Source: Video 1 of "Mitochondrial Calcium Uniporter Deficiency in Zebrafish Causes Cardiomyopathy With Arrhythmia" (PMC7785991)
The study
The authors use TALEN genome editing to make zebrafish carrying a mutation in MCU, the channel that is the main route for calcium into the mitochondrial matrix. They compare hearts of mutant and wild-type fish by histology, electron microscopy, electrocardiography and RNA sequencing.

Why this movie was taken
It is the wild-type control, to be compared with a matching movie of an explanted MCU mutant heart. It shows one heart removed from a wild-type fish (adult, judging from the paper's methods; exact age not given for this movie) and viewed whole in a single panel against a dark background. No fluorescent marker or stain is mentioned; the colours appear to be those of the tissue and blood under ordinary light. The zebrafish heart has one atrium and one ventricle, but no labels in the frames say which part is which. Frame interval, magnification and scale are not stated, and no clock or scale bar is printed.

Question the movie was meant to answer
How do the parts of an explanted wild-type heart move over time, if at all, and how regular and how large are any movements?

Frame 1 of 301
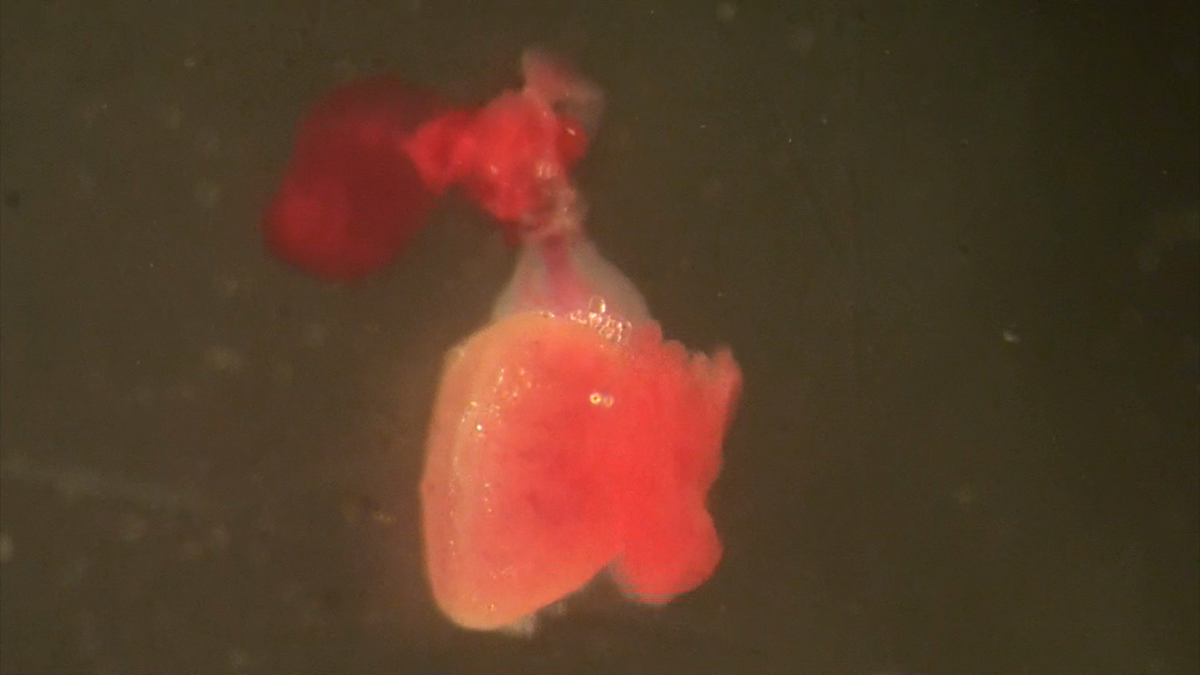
This wild-type heart, cut off from nerves and circulation, can beat only if its own pacemaker still fires. No label names the parts, but anatomy suggests them: the thick-walled, paler chamber is probably the ventricle, the translucent white cone above it the elastic bulbus arteriosus, and the thin-walled, lobed, blood-filled sac beside it the atrium. Dark red blood, probably clotted, clings to the torn outflow vessel beyond the bulbus.

In zebrafish generally, pacemaker cells where the veins enter the atrium start each beat. The impulse crosses the atrium, is delayed at the atrioventricular canal, then spreads through the ventricle. In each myocyte, calcium entering through the membrane and released from internal stores drives contraction, then is pumped away. MCU lets mitochondria take up some of that calcium, which can match ATP supply to work and may shape rhythm. This control sets the intact-MCU baseline for rate, regularity and chamber coupling.

Here the atrium still holds blood, and its walls are spread into rounded lobes. Comb-like lines along the lower lobe, an interlacing effect of fast motion, suggest that it is already moving, while the ventricle's edge looks sharp. One frame cannot show whether the atrium is contracting or filling, or whether the ventricle beats at all.

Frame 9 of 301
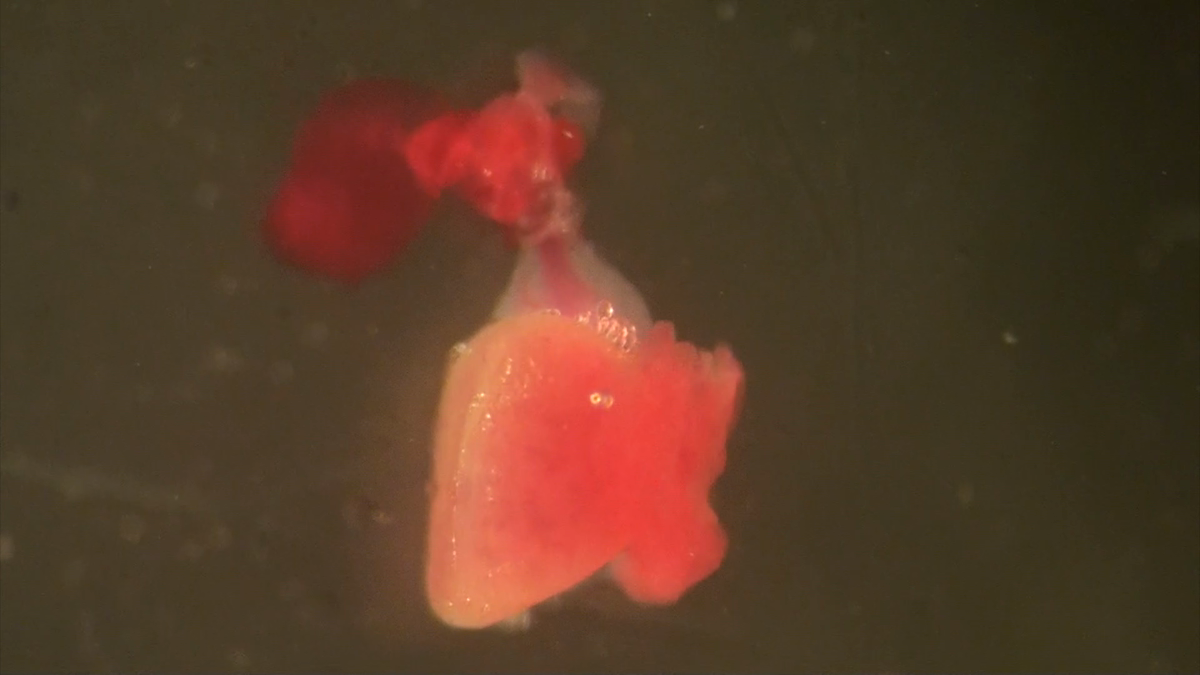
The atrium completes one contraction and relaxation, so the pacemaker is still firing in this isolated heart. Its lower lobe pulls up and its upper lobes draw down off the bulbus base, leaving the chamber shortest around frames 3 to 4. By frames 8 to 9 the lobes have spread again. The earlier lobe motion was therefore the onset of contraction, not filling.

Probably calcium rises nearly together across the thin atrial wall, then is pumped back into stores and out of the cells, letting crossbridges release. With venous return cut, elastic recoil and blood remaining in the heart may reopen the lobes; the frames do not show which way blood moves.

The ventricle responds during the atrial squeeze rather than after it. Its outer wall bulges slightly outward at frames 2 to 3, then jumps inward at frame 4 while the atrium is still at its shortest, and keeps moving inward through frame 9 as the atrium lets go. The inward movement outlasts the atrial squeeze, so it is probably ventricular contraction after a short atrioventricular delay, though some passive tugging is not excluded.

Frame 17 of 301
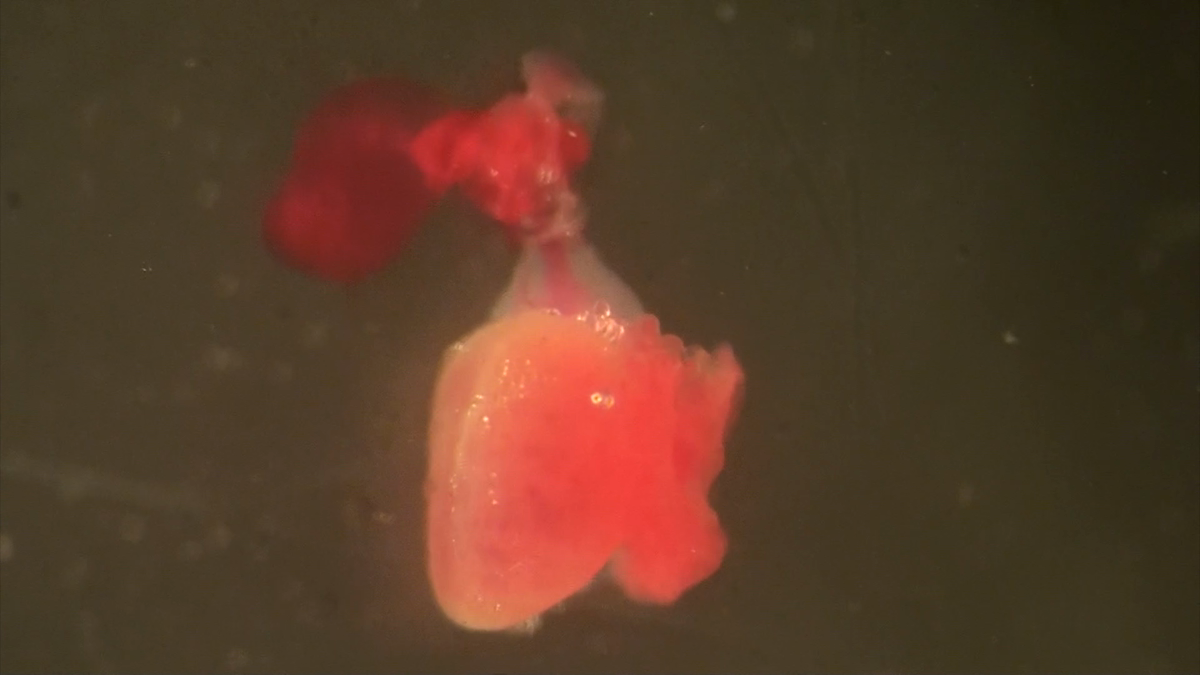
The ventricle relaxes after a contraction of its own, which strengthens the earlier suspicion of a delayed ventricular beat. Its outer wall, drawn in and flattened at frame 9, stays near that shape for a few frames, then bulges outward gradually. The lower border also rounds out by frame 17, while the pale wall turns pinker. The atrium remains spread and does not squeeze again, so passive tugging from it explains this poorly.

Ventricular myocytes are probably pumping calcium back into stores and out of the cell, releasing crossbridges so the wall can recoil. Blood probably re-enters the spaces between the muscle strands, giving the pinker tone, but its source is not visible. The blood column inside the bulbus is slightly wider around frames 9 to 11, while the ventricle is most drawn in, and narrow again by frame 17, which would fit a little blood being pushed out and draining back or onward; the change is small.

A darker patch appears along the atrium's outer edge, perhaps pooled blood or a fold as the sac resettles. The order so far, atrium then ventricle, fits conducted coupling, but one cycle cannot establish regularity.

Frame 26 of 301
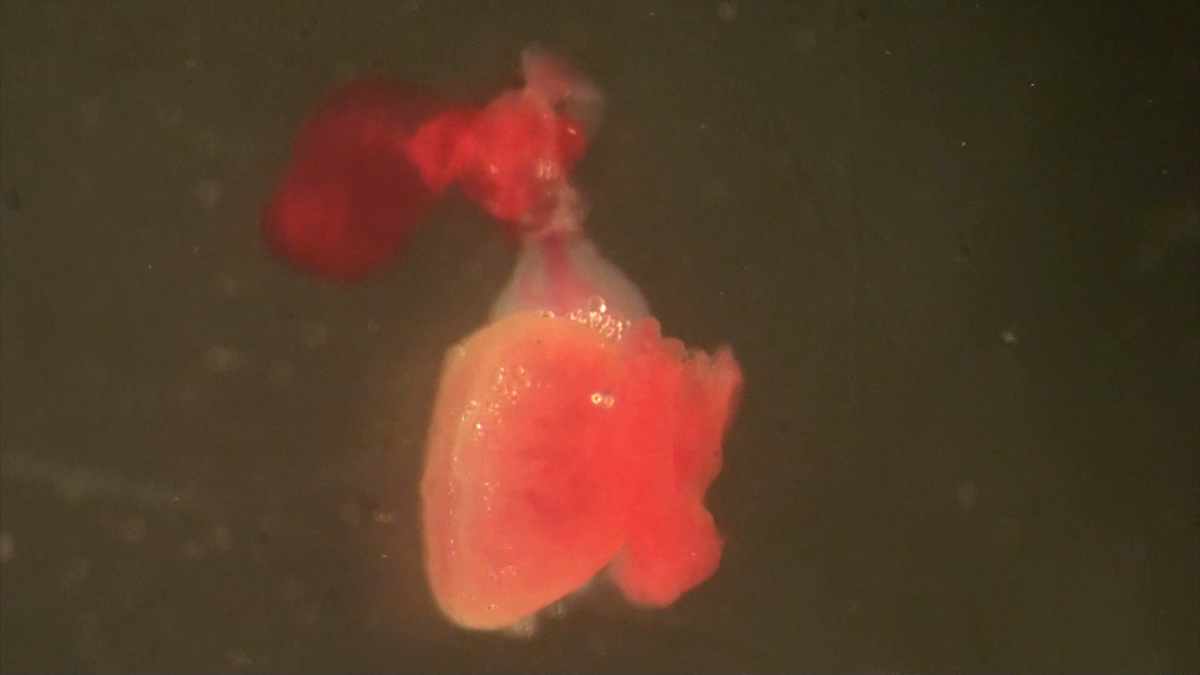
The heart is now in diastole: the ventricle finishes relaxing, then both chambers rest, with no new beat by frame 26. The ventricle's outer wall bulges a little further until about frames 20 to 21 and then holds its shape, while its lower border settles closer to the atrial lobe. This slowing fits myocytes that have cleared most of their contraction-triggering calcium, leaving a slack wall near its resting volume.

Darker patches become clearer in the middle of the ventricle, probably blood in the spaces between muscle strands showing through the relaxed wall. The lower atrial lobe draws in very slightly at its outer edge, far less than in its earlier squeeze. It may be passing some blood passively into the ventricle or simply being shifted as the ventricle widens; the frames cannot separate these.

More than 20 frames have passed since the atrial squeeze peaked, so the pacemaker cycle is longer than that. Probably its cells are slowly depolarizing toward threshold, but regularity still needs the next beat.

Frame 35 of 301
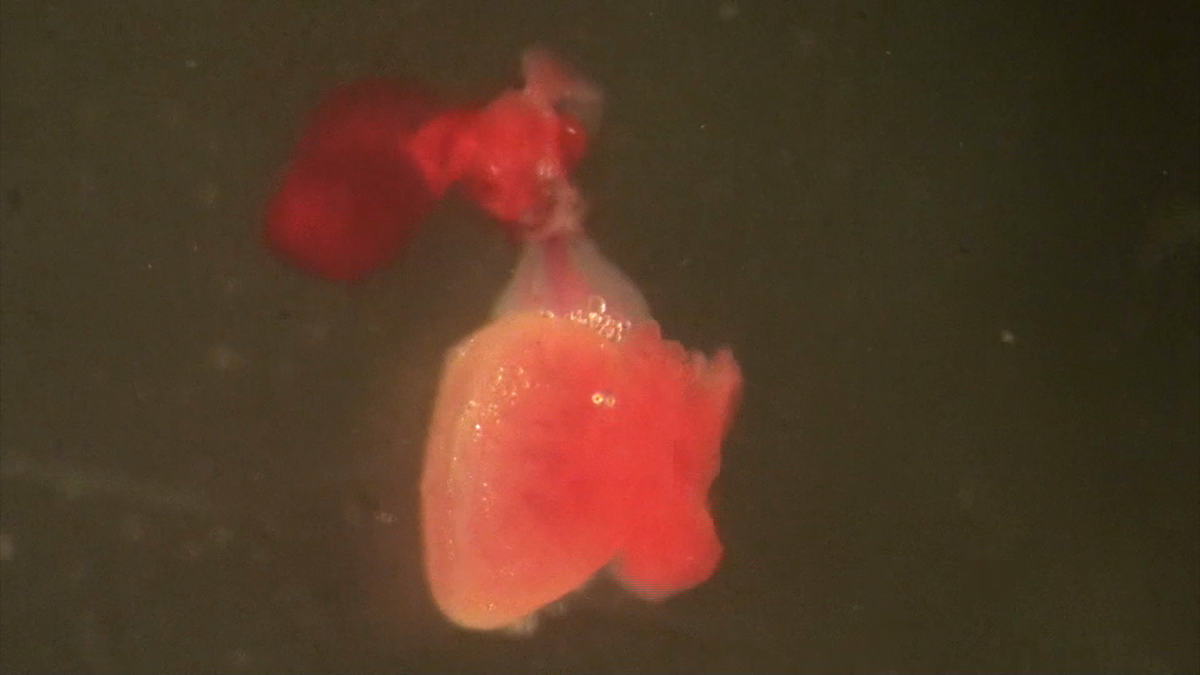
The pacemaker fires again: after a quiet diastole lasting to about frame 33, the atrium begins its second contraction by frame 35. Its lower lobe pulls up toward the ventricle, with motion combing along the rising edge, and the indentation between its lobes becomes shallower. This repeats the way the first squeeze began. The ventricle keeps its full outline and dark central patches, so the atrium is moving under its own tension rather than being pulled by the ventricle.

The sinoatrial pacemaker cells have probably reached threshold and sent an action potential through the atrial wall, where calcium entry is starting crossbridge cycling. The impulse has probably not yet crossed the atrioventricular canal, or has only just done so, since no ventricular shortening is visible.

Frame 1 caught a similar early stage, so this first cycle lasts roughly 34 frames, much of it spent in rest. A single interval sets an approximate period but cannot show regularity; the test is whether the ventricle follows and later intervals match.

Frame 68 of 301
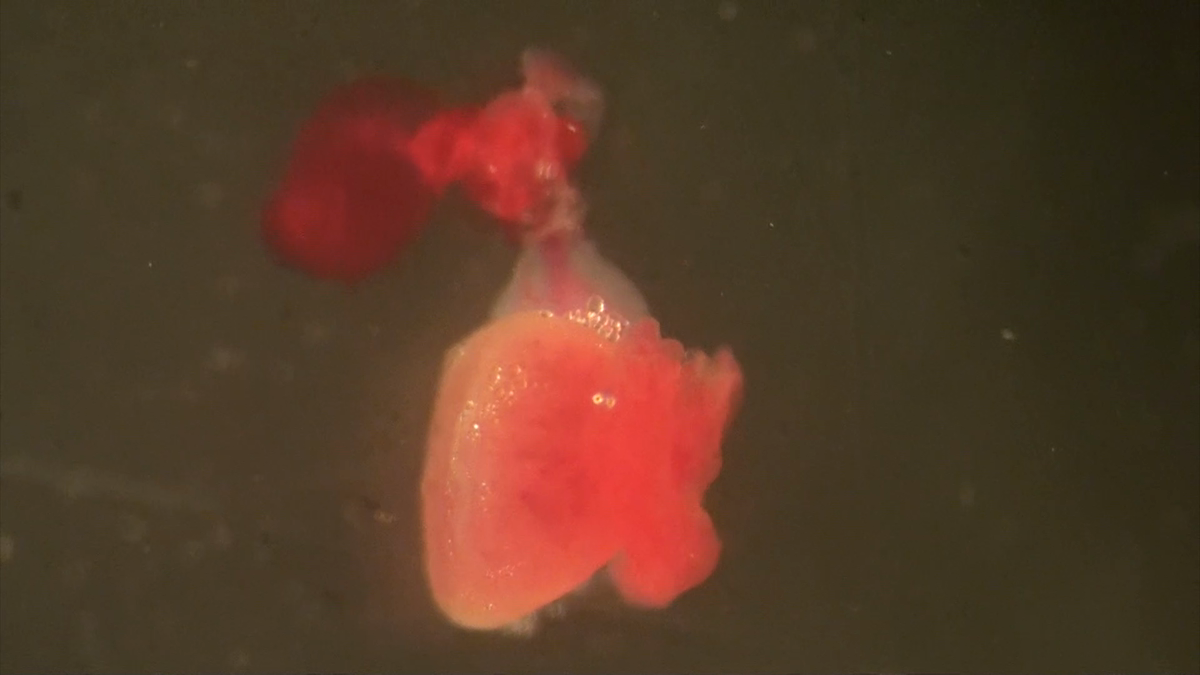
The ventricle follows the second atrial beat, so the impulse crosses the atrioventricular canal again and both chambers complete a second cycle. By frame 41 the lower atrial lobe has already re-spread, while the lobe beside the bulbus still sits drawn back. The ventricle's outer wall has flattened inward; it stays flattened at frame 46, then bulges out to its resting outline over the next seven or so frames. This repeats the first beat's order and approximate timing, making conducted coupling more likely than chance movement.

The wall pales while shortened, and the dark central patches return as it relaxes, probably as muscle strands squeeze together and then let blood back between them. The change in outline is small, but the blood column inside the bulbus widens by roughly a tenth while the ventricle is shortened and narrows as it relaxes. That fits a small volume pushed into the bulbus lumen, although the ventricular base also shifts and could spread or tilt the column, so ejection is suggested but not proven.

Both chambers then rest through frame 68, 33 frames after the second onset was seen. With no third squeeze yet, this cycle is about as long as the first or longer; regularity remains untested.

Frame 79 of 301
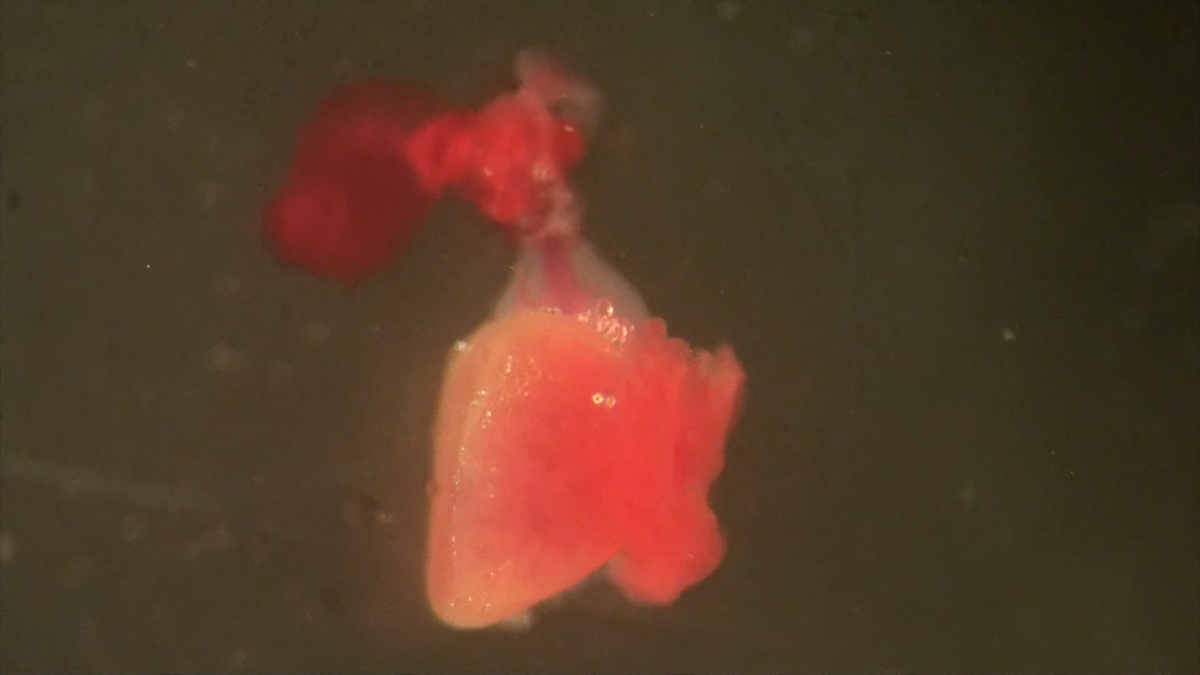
The pacemaker delivers a third beat nearly on schedule, and the ventricle answers again. The atrium starts to squeeze by frame 69, is shortest around frames 71 to 72, then re-spreads its lobes over the next few frames. Onsets near frames 1, 35 and 69 give two intervals of about 34 frames, the first direct sign of a steady rhythm, though two intervals are still few.

The ventricle bulges slightly outward as the atrium squeezes at frame 70, then reverses: its outer wall is drawn in past its resting line by frame 72, while the atrium is still short, and goes on flattening to frame 79, its rim paler and its dark central patches fainter. The two contractions therefore overlap for a few frames, with the ventricle starting about two frames after the atrium and holding long after it has let go. The lag is as expected if the impulse is slowed at the atrioventricular canal. The atrium's faster squeeze and recoil probably reflect its thin wall and shorter action potential; in zebrafish, ventricular action potentials last longer, sustaining calcium entry and tension.

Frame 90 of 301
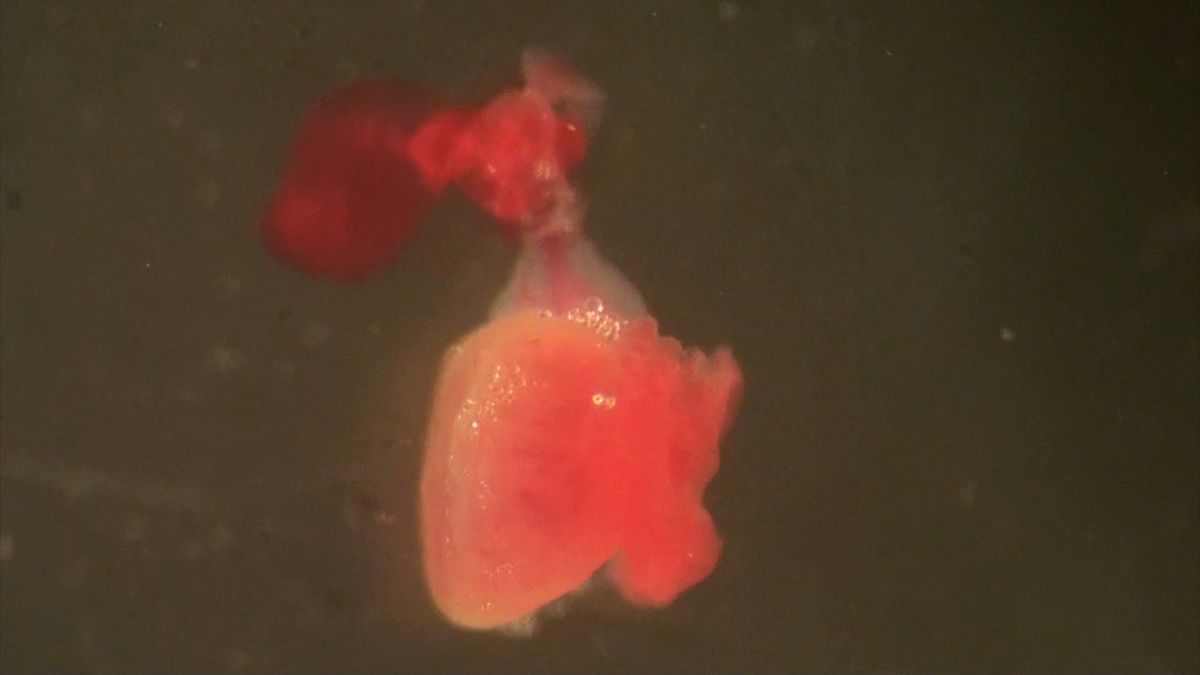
The ventricle relaxes from its third beat on nearly the same schedule as the first, so the rhythm repeats in its relaxation phase as well as at onset. Its outer wall stays drawn in through about frame 81, then bulges outward to regain its resting line by about frame 87, roughly 18 frames after this atrial squeeze began; the first beat's wall took about as long. It then holds steady to frame 90. Dark central patches sharpen as the wall widens, again fitting blood returning between slackening muscle strands.

The atrium makes no new squeeze. Its lower lobe shifts slightly inward at its outer edge, as in the first diastole, so this small movement probably belongs to ventricular recoil or passive emptying.

In vertebrate heart muscle generally, the reticulum calcium pump and sodium–calcium exchanger do most of the calcium removal behind relaxation; uptake through MCU is usually a small share per beat. This movie cannot measure that share, but it sets a wild-type relaxation time to compare with the mutant.

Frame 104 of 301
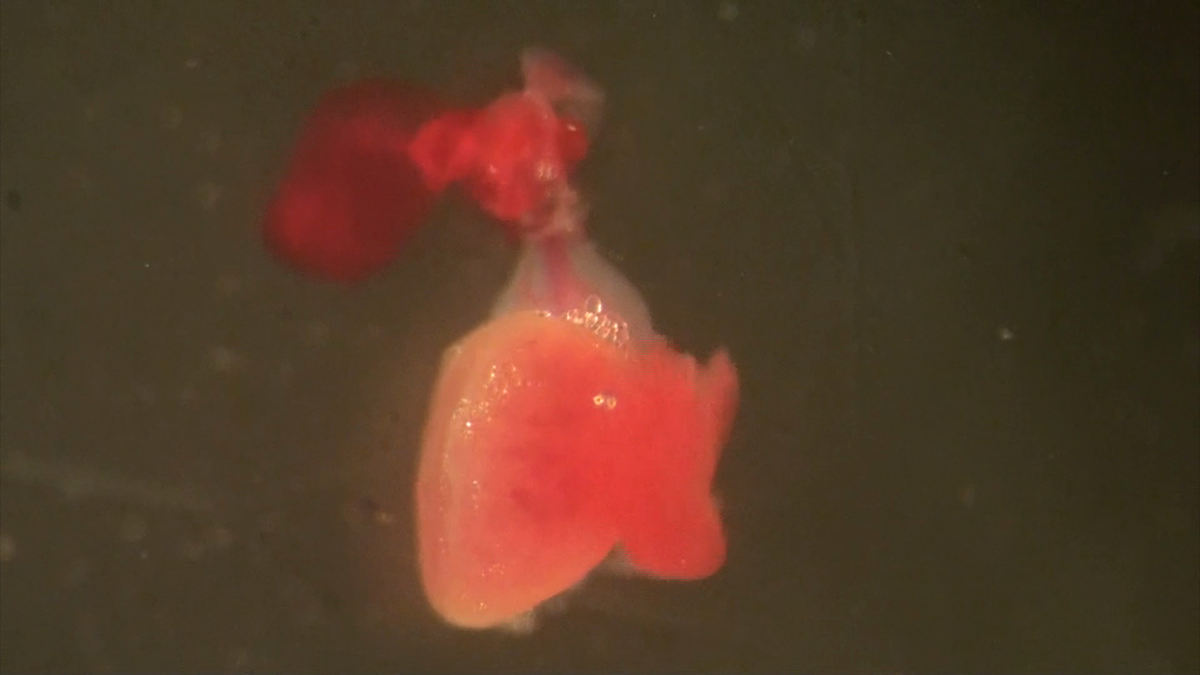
The pacemaker fires a fourth time on schedule, and the atrial squeeze now appears to fill the ventricle. The heart rests with almost no change through frame 102. By frame 104 the atrium's lower lobe has pulled up sharply and its upper lobes have drawn down off the bulbus base, smoothing the scalloped margin. That puts onset near frame 103, a third interval of about 34 frames, so the rhythm looks regular over these four beats.

As the atrium shortens, the ventricle's outer wall, steady through diastole, bulges outward by about 2% of its width and its dark central patches spread and deepen, most strongly on the side next to the atrium. Blood probably crosses the atrioventricular valve and stretches a still-relaxed wall. In intact adult zebrafish this is the main route of filling: blood-flow recordings show that most inflow comes during atrial contraction rather than early relaxation [PMC5278526]. Mechanical pushing by the atrium, or its wall bunching up beside the ventricle, could contribute to the shift and the darkening. Such stretch generally lets heart muscle contract more strongly. Ventricular shortening has not yet begun, as expected with atrioventricular delay.

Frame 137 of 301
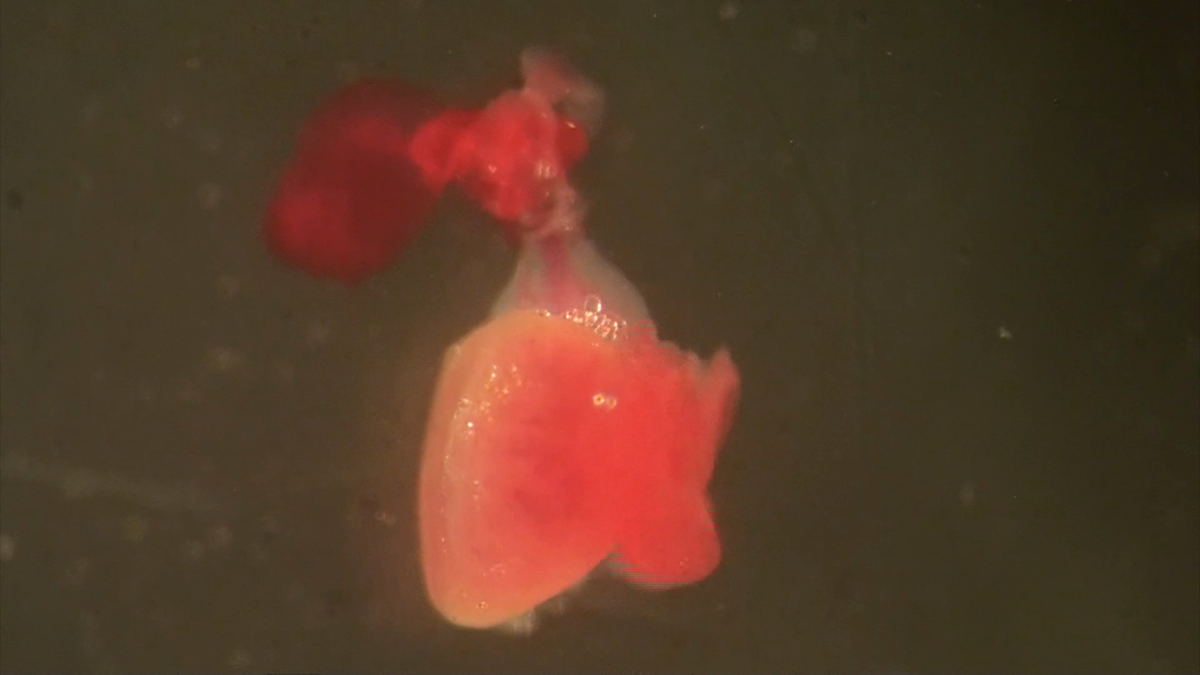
The pacemaker completes a fourth cycle and starts a fifth on time, so this isolated heart keeps a steady beat, with one ventricular contraction seen for each completed atrial one. Atrial onsets near frames 1, 35, 69 to 70, 103 to 104 and now about 136 to 137 give four intervals close to 34 frames. By frame 109 the atrium's lower lobe has re-spread while the ventricle's outer wall is drawn in. The ventricle has largely relaxed by frame 121, then both chambers rest until the lower lobe lifts again at frame 137.

A dark patch along the atrium's outer edge returns in diastole and is lost as this squeeze begins, so it is probably blood or a fold in the refilled sac rather than a lasting clot.

With nerves cut, this regularity must come from within the heart, probably from the pacemaker cells' own membrane currents and calcium cycling. In mice, blocking MCU leaves resting heart rate largely unchanged but blunts its rise under adrenergic stress, so a similar resting rate in the mutant would not exclude a role.

